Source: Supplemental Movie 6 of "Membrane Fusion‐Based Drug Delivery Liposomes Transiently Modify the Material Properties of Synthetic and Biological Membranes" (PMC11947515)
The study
The authors make positively charged liposomes intended to deliver cargo by fusing with membranes, mix them with artificial giant vesicles or living cells, and test what the liposomes do to the properties of the receiving membranes.

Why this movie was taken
It is one of a series in which living human embryonic kidney (HEK) cells are given different liposome concentrations; here 400 µM total lipid, DOTAP:DOPE 50:50, at 37 °C in 300 mM sucrose. Green is Bodipy C16, a lipid dye carried in the liposome membrane (0.5 mol%). Red is sulforhodamine B (SRB, 10 µM in the methods), a water-soluble dye in the outside medium that does not cross intact membranes and serves as a leakage marker. Single confocal view with both channels overlaid. Imaging began right after the liposomes were added. The printed clock runs from 0.0 to 1504.1 s over 170 frames, about 9 s apart. No scale bar. The file number does not follow the movie number, but the caption and colours fit Movie 6.

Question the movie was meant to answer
At this liposome concentration, where does the liposome dye go over time, does cell shape change, and does the outside dye enter the cells?

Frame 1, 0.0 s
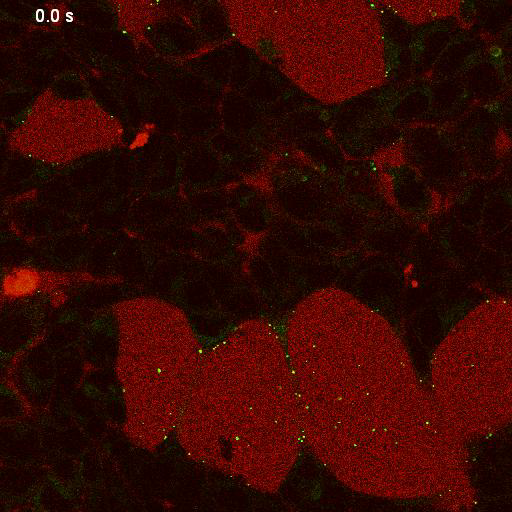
The HEK cells form a crowded, largely confluent sheet whose plasma membranes are still sealed. SRB fills the cell-free gaps and the narrow clefts between neighbours, while nearly all cell interiors stay dark. A few compact bodies hold more SRB than the medium itself, including a rounded one with a tapering extension. They are probably cells or debris that were already damaged and bind the dye, so they make a poor baseline for leakage.

Cell surfaces normally carry net negative charge from sialic acids, proteoglycans and some lipids. DOTAP's positive charge should draw liposomes there, more strongly in low-salt sucrose because few ions screen the attraction. DOPE, a cone-shaped lipid, favours the bent intermediates of fusion. Fusion would put Bodipy C16 and cationic lipid into the plasma membrane, adding area and perhaps destabilising it; endocytosis would instead leave dye in internal spots.

Delivery has only begun. Bodipy C16 sits in discrete puncta, some within the gaps and others lined up on cell edges facing them, so liposomes or their clusters have reached exposed surfaces first. No continuous labelled membrane outline is evident. The faint Bodipy-channel haze around darker, probably nuclear, areas could be early dye transfer or autofluorescence. Docking and fusion cannot yet be told apart.

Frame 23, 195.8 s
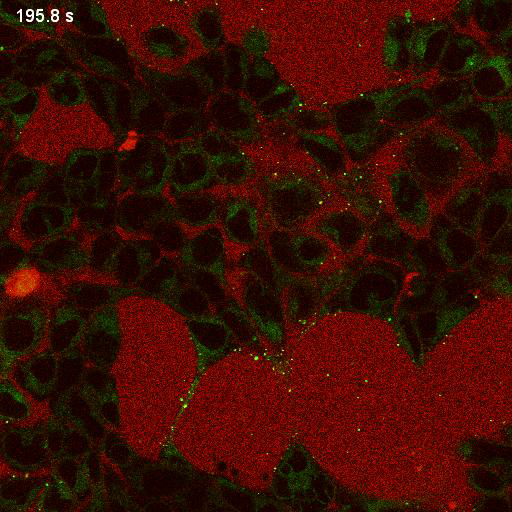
Bodipy C16 is now moving from liposomes into the cells. Its signal rises gradually, clearly by about 100-130 s, and spreads through cytoplasm around dark nuclei, even in cells deep in the sheet, while puncta persist at cell edges. This diffuse pattern so soon suggests lipid transfer and redistribution into internal membranes rather than endocytosis alone. It does not prove fusion, because a fatty-acid dye can also exchange between membranes and flip inward.

Neighbouring cells are also separating: SRB-filled clefts broaden, outlining individual cells. One thin process bridging the gaps gains Bodipy label, while another fades from the plane and its two gaps merge, possibly by retraction. Cell shrinkage, rounding or weakened adhesion in sucrose, if calcium is low, could explain the separation; a focal shift may contribute.

Most interiors still exclude SRB, so dye uptake precedes any general leakage. A few dark, rounded SRB-excluding bodies along the lower gap edge may be blebs, but their origin is unclear.

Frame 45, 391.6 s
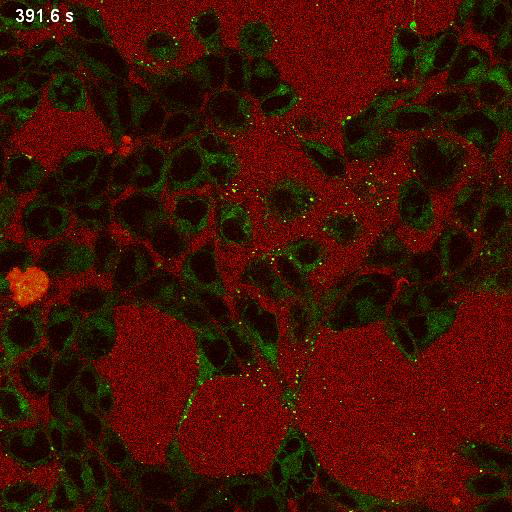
The cells keep taking up liposome lipid while losing contact with one another. In the centre of the sheet, clefts widen into a continuous SRB-filled space whose share of the area roughly doubles, from about 28% to 57%, fastest before about 290 s and more slowly afterwards, leaving several cells as smaller, rounder islands. Weakened adhesion and cortical contraction are likely contributors. However, HEK cells given SRB without liposomes in the same study also draw apart over their first several minutes, so part of this early loosening may not need liposomes. This single plane, which may be drifting, cannot show whether cell volume falls.

Bodipy C16 strengthens in the cytoplasm, still sparing nuclei, and no uniform plasma-membrane rim appears. Delivered dye therefore probably moves quickly into endoplasmic reticulum and other internal membranes. Puncta increasingly decorate newly exposed cell margins, suggesting that separation opens fresh docking surface, which could speed further delivery.

Most cells still exclude SRB, so their membranes tolerate this lipid load without general leakage. The already SRB-rich body becomes lobed, consistent with continuing breakdown.

A punctate strand again spans the lower gap, so the earlier disappearance was probably a focus change, not retraction. The dark bodies beside that gap merge into the advancing cell edge, which weakens the bleb reading.

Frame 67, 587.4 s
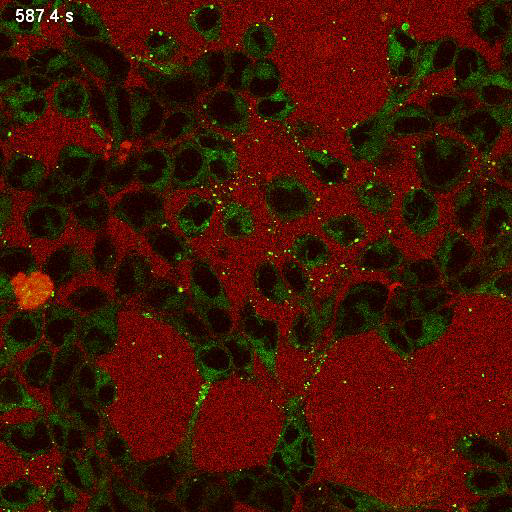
The central opening of the sheet has nearly stopped, while loosening spreads to cells left of centre, and their plasma membranes still hold. The SRB-filled share of the centre stays near 57-59%, with cells there sitting as compact islands with crisp, rounded margins; left of centre it grows from about 19% to 28%. Yet the largest central cell shows a broader profile and a larger dark nucleus, and a faint neighbour emerges as a clear cell body. This favours rounding up through the imaged plane, or focal drift, over uniform shrinkage. Drift deserves weight: in the same study's 100 µM movie, a sudden focus step restores crowded cells beneath what had looked like open, punctate space.

Bodipy C16 rises modestly and turns granular in some cells, consistent with internal membranes plus some endocytic vesicles. Puncta grow more numerous and brighter at margins and in apparently vacated spaces. They are probably liposome clusters caught on retraction fibres or residual matrix, or lying on low cell surfaces near the plane. Many carry both signals, perhaps because anionic SRB binds DOTAP, so a two-dye spot is not evidence of leakage.

Nuclei remain SRB-dark in most cells. SRB is small enough to cross nuclear pores, so major plasma-membrane leakage should have filled them.

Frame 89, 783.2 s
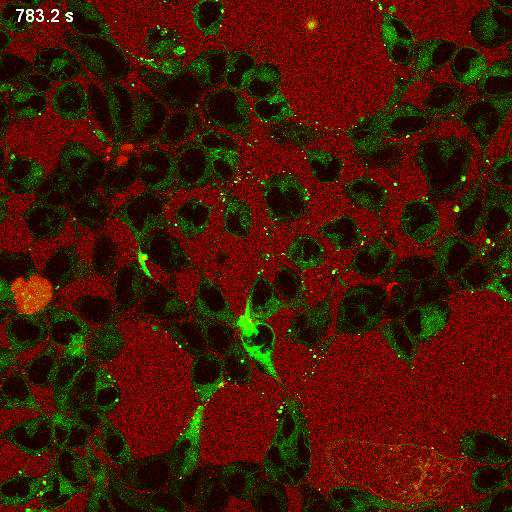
Liposome delivery has become strikingly uneven, with one cell receiving a sudden, large lipid load. Between about 685 and 721 s, an intense Bodipy C16 mass appears at one end of a cell on the gap margin. By 748 s its label fills the cytoplasm, outlines the dark nucleus and reaches the far tip. Probably a large liposome cluster landed and its lipid spread from that contact through connected membranes, too fast for endocytosis alone. This favours fusion, though hemifusion or dye exchange remain possible. A smaller deposit elsewhere likewise extends from a compact spot into a streak, perhaps along a thin process.

The loaded cell's nucleus stays SRB-dark, so even this dose has not caused general leakage. The strand between the lower gaps brightens and broadens, and may be a slender cell.

In the large gap, a flat, granular, SRB-filled outline sharpens from 623 s. It may be a permeabilised cell ghost, but no filling event was seen and a focal shift could reveal it.

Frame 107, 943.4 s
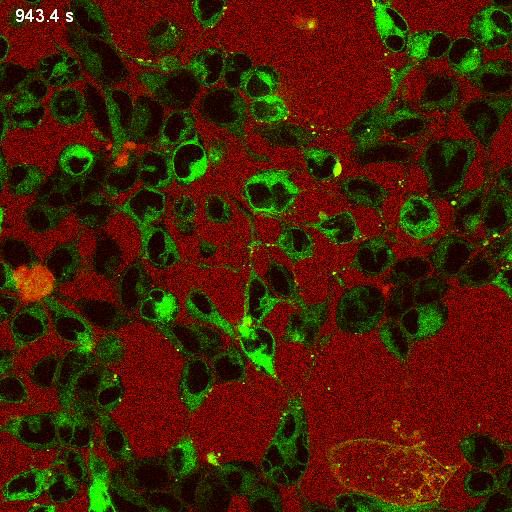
Liposome delivery is turning from isolated events into a staggered wave, as cell after cell takes on a large lipid load. A central-left cell brightens on one side by about 836 s, then shows labelled cytoplasm and a rim around its dark nucleus within roughly 50 s as it rounds. Several others follow, including the largest central cell by 943 s. Spread from one side, then around the nucleus, fits lipid entering locally and moving through ER and nuclear envelope, though dye exchange still cannot be excluded. The earlier streak shrinks and disappears while the adjacent cell brightens, so that cell probably absorbed it.

The strand between the lower gaps is indeed a slender cell: it loses its upper contact and shortens into a compact body, probably by contraction after weakened adhesion. Fine labelled threads now link central cells, likely retraction fibres or tethers.

Loaded cells' nuclei remain SRB-dark, so they still exclude the dye. The SRB-filled outline gains Bodipy, supporting a permeabilised ghost binding liposomes.

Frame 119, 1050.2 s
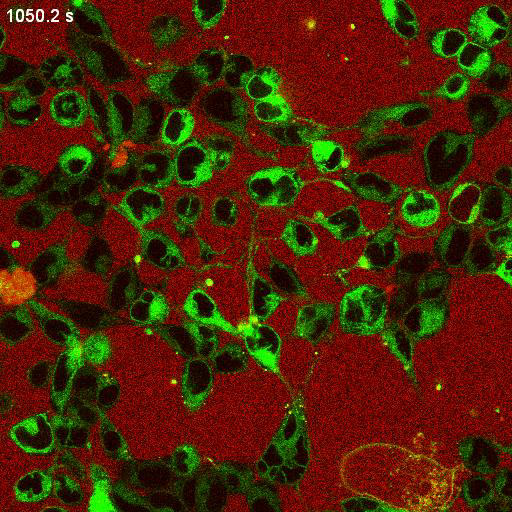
Liposome loading has now, in one cell, been followed by sudden loss of the plasma-membrane barrier. At the right of the sheet, a cell starts gaining Bodipy C16 near 943 s and is heavily loaded by 961 s, while its nucleus stays SRB-dark through 997 s. By the next frame, at 1006 s, SRB has entered to about a third of the medium's level, and it reaches roughly half by 1050 s. In that same step of about 9 s, the lobed nucleus expands into a smooth oval about half again as large, and the thick cytoplasmic label begins thinning towards a two-dye rim. An abrupt rupture with water inflow fits this best; the slower later filling suggests a limited opening. Excess cationic, cone-shaped lipid probably caused it, although osmotic or mechanical stress could contribute.

Load alone does not decide the outcome. Nearby, another cell's cytoplasm brightens strongly as a cluster docked on its edge shrinks, which fits absorption of that cluster, yet its nucleus still excludes SRB, as do most others.

Adhesion keeps failing: at the upper-right gap, a long process lets go between about 1024 and 1032 s, and adjacent cells round up. The large SRB-filled outline becomes smoother and rounder on one side, with its granules concentrated on the other, consistent with a swollen, permeable ghost.

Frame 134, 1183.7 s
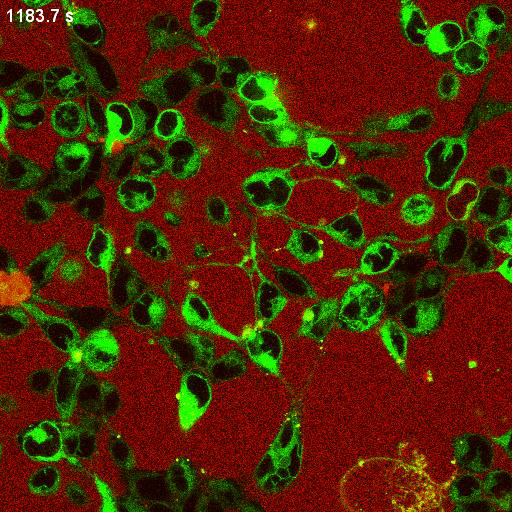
The loading wave continues, but leakage has not spread with it: most cells absorb heavy liposome doses and stay sealed. Delivery from a visible source is clearest in a central-left cell that is only weakly labelled at 1086 s. A two-dye deposit sits on its edge at 1095 s, label runs around the cell rim by 1104 s, and the cytoplasm is filled by about 1121 s, far too fast for endocytosis alone. Beside the SRB-rich debris, another cell goes from weakly labelled to intensely loaded by about 1095 s, and a cell on the lower gap fills progressively from its narrow tip. Their nuclei remain SRB-dark. In the earlier leaky cell, SRB climbs on to about three-quarters of the medium's level and the rim indents, so its leak stays open and it has probably lost volume control.

Adhesion loss can be quick. One central-left cell releases its drawn-out corners and becomes round within about 45 s, as expected if cortical tension wins once attachments fail. Threads between central cells gather into a brighter branched junction, probably retraction fibres or membrane tethers merging under tension.

The ghost shifts partly out of the field and its smooth side rounds into an arc, while its granular mass packs towards the neighbouring cells. That suits a lax, permeable envelope rounding up, not a sealed cell swelling.

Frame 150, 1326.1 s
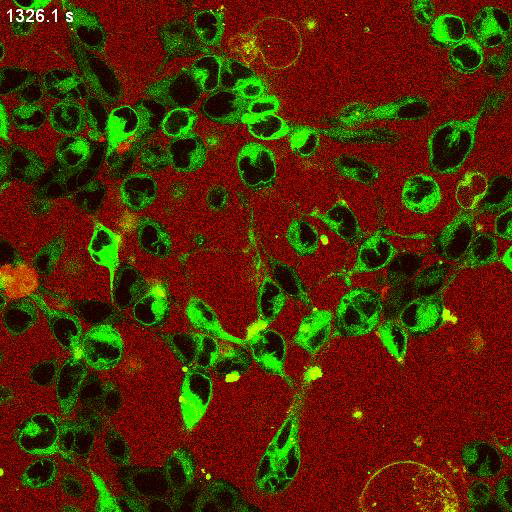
Most HEK cells keep absorbing liposome lipid behind sealed membranes. One cell below the central group carries a compact deposit on its edge at 1183.7 s; by 1210 s the deposit is gone and Bodipy C16 has spread through its cytoplasm, again fitting local lipid merger. Larger two-dye clusters now settle on margins and threads, probably liposome aggregates that could supply further sudden doses. Loaded nuclei remain SRB-dark, while the earlier leaky cell stays filled and its rim folds further.

The largest central cell's long process gains a two-dye deposit, then detaches between about 1210 and 1228 s, and the cell rounds up. The added lipid may have weakened it, but tension alone could suffice.

A second SRB-filled envelope with a granular mass appears beside the upper group between 1228 and 1255 s. It is probably another ghost that drifted in, since no filling was seen. The first ghost keeps a smooth, rounded arc with its granular mass on one side, so an envelope open to the dye can still hold a regular shape.

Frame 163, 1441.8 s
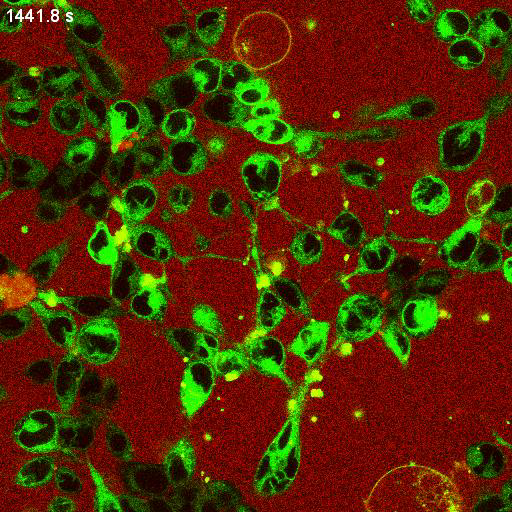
Liposome supply is now dominated by large aggregates sticking to cell margins, while detachment continues and the plasma membranes of most cells stay sealed. A two-dye cluster settles on the process above the lower central cells by 1343.9 s and remains there, with another beside it by 1441.8 s. Capture is therefore not the same as delivery: aggregation probably leaves much of the lipid without direct contact with the cell. In contrast, a cell below the leaky one becomes heavily Bodipy-labelled by the end of the interval, yet its nucleus stays SRB-dark.

One lower-central cell loses its long tail between about 1344 and 1388 s and becomes compact, consistent with retraction after weakened attachment, though its blurring suggests it also leaves the plane. Cluster-bearing threads still link other cells.

I see no new SRB entry. The first leaky cell remains filled and looks narrower and more folded. The second ghost broadens in cross-section while its granular mass largely disappears, possibly through rotation or movement out of plane.

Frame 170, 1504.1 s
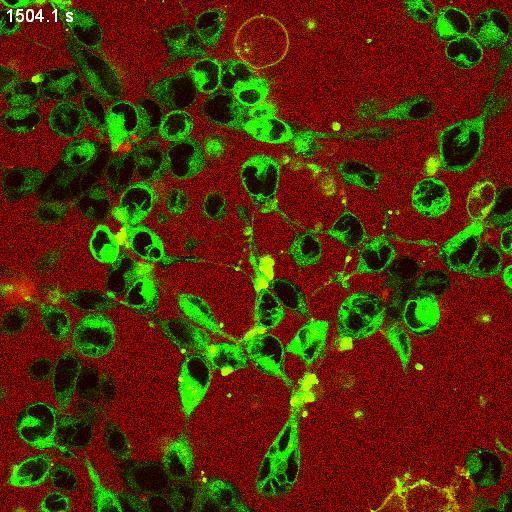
Liposome lipid is still entering cells as the movie ends, yet I see no new SRB filling, and the first leaky cell stays filled. Loading remains uneven: many rounded or tethered cells around the central opening are heavily labelled with Bodipy C16, whereas a fair number in the still-packed parts of the sheet stay faint.

The clearest mechanical failure is in an already permeable body. Inside the first ghost, the granular mass folds into a loop by about 1460 s. A two-dye body then reaches the top of its smooth envelope at about 1486 s, and by 1495-1504 s the envelope has buckled at that spot into a jagged, brighter two-dye outline. Contact with the arriving aggregate, or pull from the folding mass, probably collapsed an envelope with no sealed volume to support it.

Aggregates keep accumulating on processes and margins. One between two central-left cells dwindles by 1477 s as Bodipy spreads diffusely there, consistent with absorption, though focus could contribute. The neighbouring cell gains label steadily, by roughly 40%, so loading is not always a sudden event. SRB-dark bulges ringed by label appear along its lower edge from about 1451 s and are gone by 1495 s; they are probably blebs that retract or leave the plane.

Overall, delivery greatly exceeds leakage: the cells distribute this lipid internally while losing adhesion, and barrier failure remains rare within 25 minutes. Later survival is untested.

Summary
Cationic liposomes deliver membrane lipid to HEK cells, probably by electrostatic docking followed by fusion or dye exchange. At 0 s, Bodipy C16 is confined mostly to puncta on exposed cell edges. By 100-200 s it spreads through the cytoplasm around dark nuclei without a uniform plasma-membrane rim, suggesting redistribution into internal membranes. Cells separate in two phases: the SRB-filled share of the field rises from about 32% to 44% by 392 s, stalls near 47% until about 800 s, then climbs to 64% as loading intensifies and cells round or retract processes. From about 700 s, delivery becomes sudden and staggered: label often spreads from one side of a cell, sometimes from a two-dye aggregate seen arriving, within about a minute. Loading stays uneven, with some packed cells still faint at 1504.1 s. Most loaded cells keep SRB-dark nuclei. One heavily loaded cell loses its barrier abruptly between 997 and 1006 s, its nucleus expanding in the same step; SRB reaches about three-quarters of the medium's level by 1184 s and the cell stays filled. Two already permeable envelopes, probably ghosts, bind both dyes; one buckles at 1486-1504 s where a two-dye body touches it. Later aggregates accumulate on margins and processes, some persisting without obvious delivery.

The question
The movie answers most of this clearly. Liposome dye moves from edge puncta (0.0 s) to diffuse cytoplasmic label (195.8-587.4 s), then to heavy, uneven loading (783.2-1504.1 s), leaving nuclei unlabelled. Shape changes clearly, but its cause is only partly resolved. The study's liposome-free movie also opens early (SRB-filled share about 58% to 66% in 400 s, then only to 70% by 1990 s), and the 100 µM movie shows that focal drift alone can mimic separation. The later phase is absent from the liposome-free movie and is therefore the better candidate for a liposome effect, from one field each. SRB remains outside most cells. The authors' caption reports no permeable cells; I saw one clear entry (note at 1050.2 s). Slight leakage could go unnoticed, and ghost filling was not witnessed. Mechanism is open: in CHO cells, DOTAP:DOPE liposomes with little aromatic dye gave an endocytosis-like speckle and fused only at higher dye content [PMC5855568]. The rapid spread here argues against endocytosis alone, but dye transfer does not prove fusion.

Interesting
1. Loading is abrupt and asynchronous. Delivery may depend on rare cluster landings or a local fusion threshold. Timing is well supported, and landings are visible in some cells (694-748 s, 1095-1121 s); a general cause is moderate. Compare size-filtered with aggregated liposomes, using a dequenching lipid-mixing dye and an encapsulated cargo to separate exchange, hemifusion and full fusion.

2. Lipid load does not predict leakage: one cell leaks about 50 s after loading starts while similarly bright neighbours stay sealed. Membrane tension, repair or lipid removal may set tolerance. The difference is clear, but rests on one leaking cell. Track many cells with a tension probe, varying osmolarity and calcium.

3. Some cells contain SRB-dark, label-ringed compartments. In the lower multi-compartment cell they are visible from about 125 s, well before heavy loading, so a large lipid dose did not create them there; label may simply reveal them. They could be swollen ER or endosomes; lack of SRB argues against recently engulfed medium. Identity is uncertain, since multiple nuclei or overlapping cells remain possible. Use nuclear, ER and endosome markers with z-stacks.

